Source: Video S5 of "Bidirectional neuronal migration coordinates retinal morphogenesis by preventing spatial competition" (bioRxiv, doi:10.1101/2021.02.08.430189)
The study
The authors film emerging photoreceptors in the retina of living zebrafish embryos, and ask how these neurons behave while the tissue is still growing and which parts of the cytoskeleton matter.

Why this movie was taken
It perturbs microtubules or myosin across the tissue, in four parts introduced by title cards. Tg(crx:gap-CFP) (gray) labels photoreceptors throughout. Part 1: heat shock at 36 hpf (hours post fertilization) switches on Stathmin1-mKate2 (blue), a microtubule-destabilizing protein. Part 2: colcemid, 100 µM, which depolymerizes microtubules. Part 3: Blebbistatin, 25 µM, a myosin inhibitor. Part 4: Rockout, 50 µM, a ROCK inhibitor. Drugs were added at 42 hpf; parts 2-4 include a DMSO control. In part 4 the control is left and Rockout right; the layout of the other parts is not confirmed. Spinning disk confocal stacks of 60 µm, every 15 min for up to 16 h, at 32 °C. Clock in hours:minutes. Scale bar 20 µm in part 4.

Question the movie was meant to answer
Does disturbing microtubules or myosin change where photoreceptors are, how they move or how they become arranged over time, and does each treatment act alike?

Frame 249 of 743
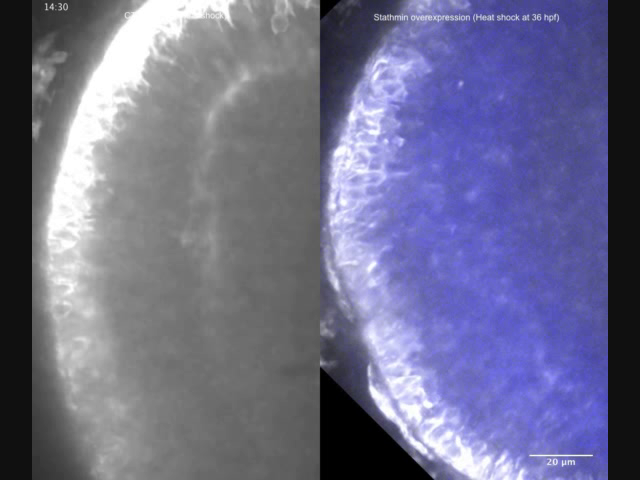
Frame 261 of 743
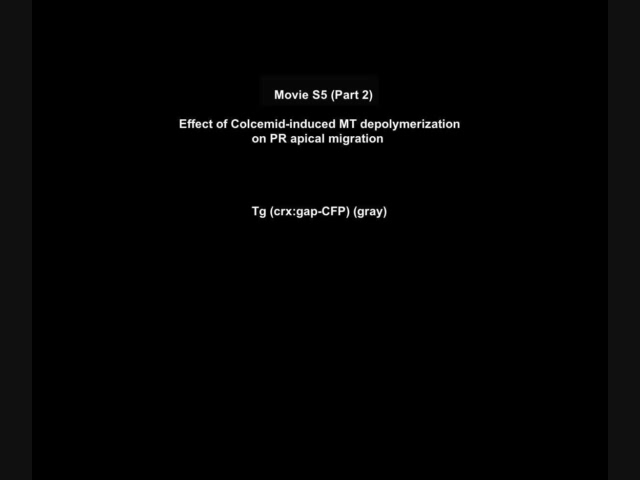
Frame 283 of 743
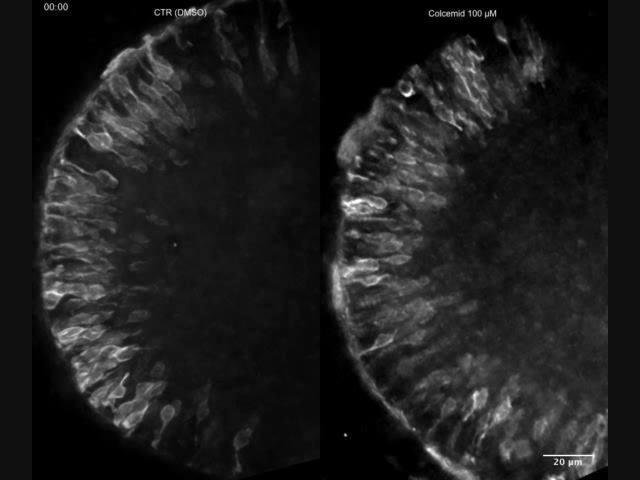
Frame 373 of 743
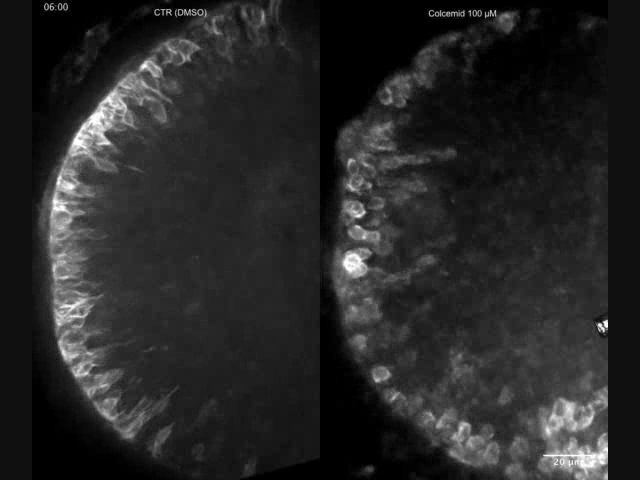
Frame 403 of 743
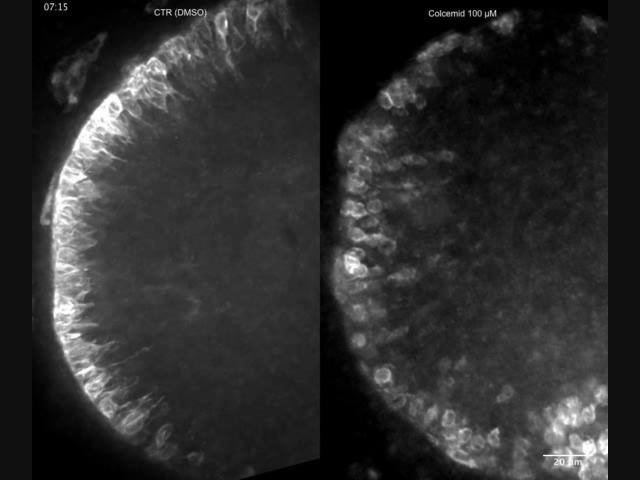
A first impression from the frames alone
Photoreceptors under colcemid empty the deep zone earlier than controls, as if microtubules hold bodies basally. Seen: at 00:00 treated bodies lie about 25-40 µm deep and are elongated. By 01:45-03:00 many deep profiles are gone and rounded cells line the apical surface, whereas the control stays about 25 µm thick until after 03:00. Inference: if the return were only myosin-driven and indifferent to microtubules, it should keep the control schedule. An earlier start suggests that microtubules restrain it, or that their loss releases GEF-H1 and raises RhoA/ROCK/myosin activity (known in other cells). Starting depths differ, and arrested mitoses could mimic early arrivals.

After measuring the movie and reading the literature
Early photoreceptor return under colcemid matches control variability
In one colcemid-treated fish retina photoreceptors gather at the surface sooner than in the control shown beside it, but two of the movie's three untreated controls also shift within the first hour, so the movie does not show that microtubules hold the cells down.

The tests that would decide this could not be run: there is one colcemid retina, with no nuclear marker and no drug combination. The question is whether that retina shows microtubules holding young photoreceptors away from the apical surface, to which they must return.

Seen: the share of photoreceptor signal 15-36 µm deep falls under colcemid from 0.61 to 0.46 in two hours, while its own control stays at 0.40-0.45 for three. A hand-traced surface agrees. But the deep zone does not really empty. Absolute deep signal drops only 19% by three hours while shallow signal rises 1.85-fold, and the lower sector, named by the first reader, shows no net loss by three hours. The treated eye starts deeper, meets its control at about three hours, then lags, at 0.32 against 0.15 by seven hours.

The timing is not special either. Two of three untreated controls in the same movie also fall in the first hour. The Rockout control reaches 0.24 by 1.5 hours, faster than colcemid; its thinning is plain by eye and in the paper's Fig. 4G. These controls are imperfect: that eye's shallow layer doubles in brightness by 1.5 hours, which dilutes the share, though deep signal also falls to 0.66 within half an hour; the Blebbistatin control dims overall. Regions within one untreated retina also differ by hours. Against my reading, all three treated sectors shift promptly, which could be a drug response. Rockout itself does not fall and Blebbistatin is flat or rises, so the measure does not fall from fading alone.

Round apical cells are probably in part arrested divisions: colcemid arrests progenitors at this surface without significantly changing their apical speed (PMC2791877), and Fig. 5F shows mitotic cells piled there. Of two bodies followed, one rose from about 12 to 4 µm and rounded, the other sank from about 19 to 30 µm. Neither can be assigned as postmitotic.

The paper shows this same pair in Extended Data Fig. 3G-H without measurement and concludes that return does not need microtubules. It already reports premature return under Stathmin and proposes that stabilized microtubules prevent backward movement, for the earlier basal phase. What remains new is only a possible brake after that phase. GEF-H1 is known elsewhere (abstracts) and untested here.

Verdict: an earlier shift towards the surface than in the paired control is seen in one of one colcemid eye. Its reading as microtubule restraint is not supported. Eye-to-eye variation is the likeliest cause, but that cause is inferred.

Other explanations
1. Microtubule loss truly brings return forward (about 18%). For: prompt share fall in 3 of 3 sectors; Stathmin cells return prematurely and the authors propose that stabilized microtubules prevent backward movement. Against: 2 of 3 DMSO eyes also fall early; absolute deep signal drops only 19% by 3 h; clearance is incomplete; no acetylated-tubulin enrichment in the apical process at 42 hpf.
2. GEF-H1/RhoA/ROCK activation (under 5%). Known in other cells (abstracts); neither GEF-H1, RhoA nor myosin is imaged here. Untested.
3. Arrested mitoses mimic early arrivals (about 40% as a contributor). For: colcemid arrests zebrafish retinal progenitors apically in M phase (PMC2791877); pH3+ cells pile up apically in Fig. 5F; the rise in shallow signal with little deep loss fits. Against as the whole story: upper-sector deep signal does fall, and 1 followed body moved apically before rounding. No nuclear marker, so that body may itself be a dividing precursor.
4. Rounding and retraction of processes (about 30% as a contributor): elongated profiles shorten and round.
5. New or brightening crx:CFP in shallow cells lowers the share without movement (about 35% as a contributor): shallow CFP rises 1.85-fold by 3 h under colcemid and 4.2-fold in the Rockout control.
6. Drift, focus or bleaching (under 10% for the early fall): tissue shifts along the upper surface, and late treated values are weaker.
Rivals 3-5 can coexist with each other and with the main explanation.

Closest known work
Nearest: the source preprint 10.1101/2021.02.08.430189 (opened): premature return under Stathmin and a proposed microtubule brake on backward movement. Same idea; differs in perturbing cells from birth. What is left as new is only a possible brake after the basal phase, which this movie does not establish.
PMC2791877, Norden 2009 (opened): zebrafish retinal progenitors in 20 µM Colcemide keep apical nuclear migration with no significant speed change and arrest in M phase apically; microtubule polymerization undetectable by 180 min. Same tissue and drug; dividing cells, lower dose. Argues against faster return and supports the mitosis rival.
PMC8356022, mouse rods (opened at passages): apical jumps need dynein; 45 nM demecolcine tested, outcome not retrieved. Different species and microtubule role.
PMC7399486 (abstract only): GEF-H1 release activates RhoA in cancer cells. Same proposed mechanism, different cells.
I searched for a journal version of the source and did not find it.

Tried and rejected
Repeated or spliced frames: each timepoint is held for a few frames and both panels update together.
Texture-based depth: noisy in the dim treated panel.
Absolute shallow CFP in the lower treated sector: negative background-subtracted start, unusable.
Fixed surface line only: replaced by an automatic surface and kept as a sensitivity check.
Deep share alone: it mixes deep loss with shallow gain, so absolute signal and D90 were added; this weakened both the reader's 'emptying' and my Rockout-control comparison.
Full tracking: crowding and 15 min steps allow only 2 examples.
Stathmin part 1 as a replicate: begins at 36 hpf, before the return.

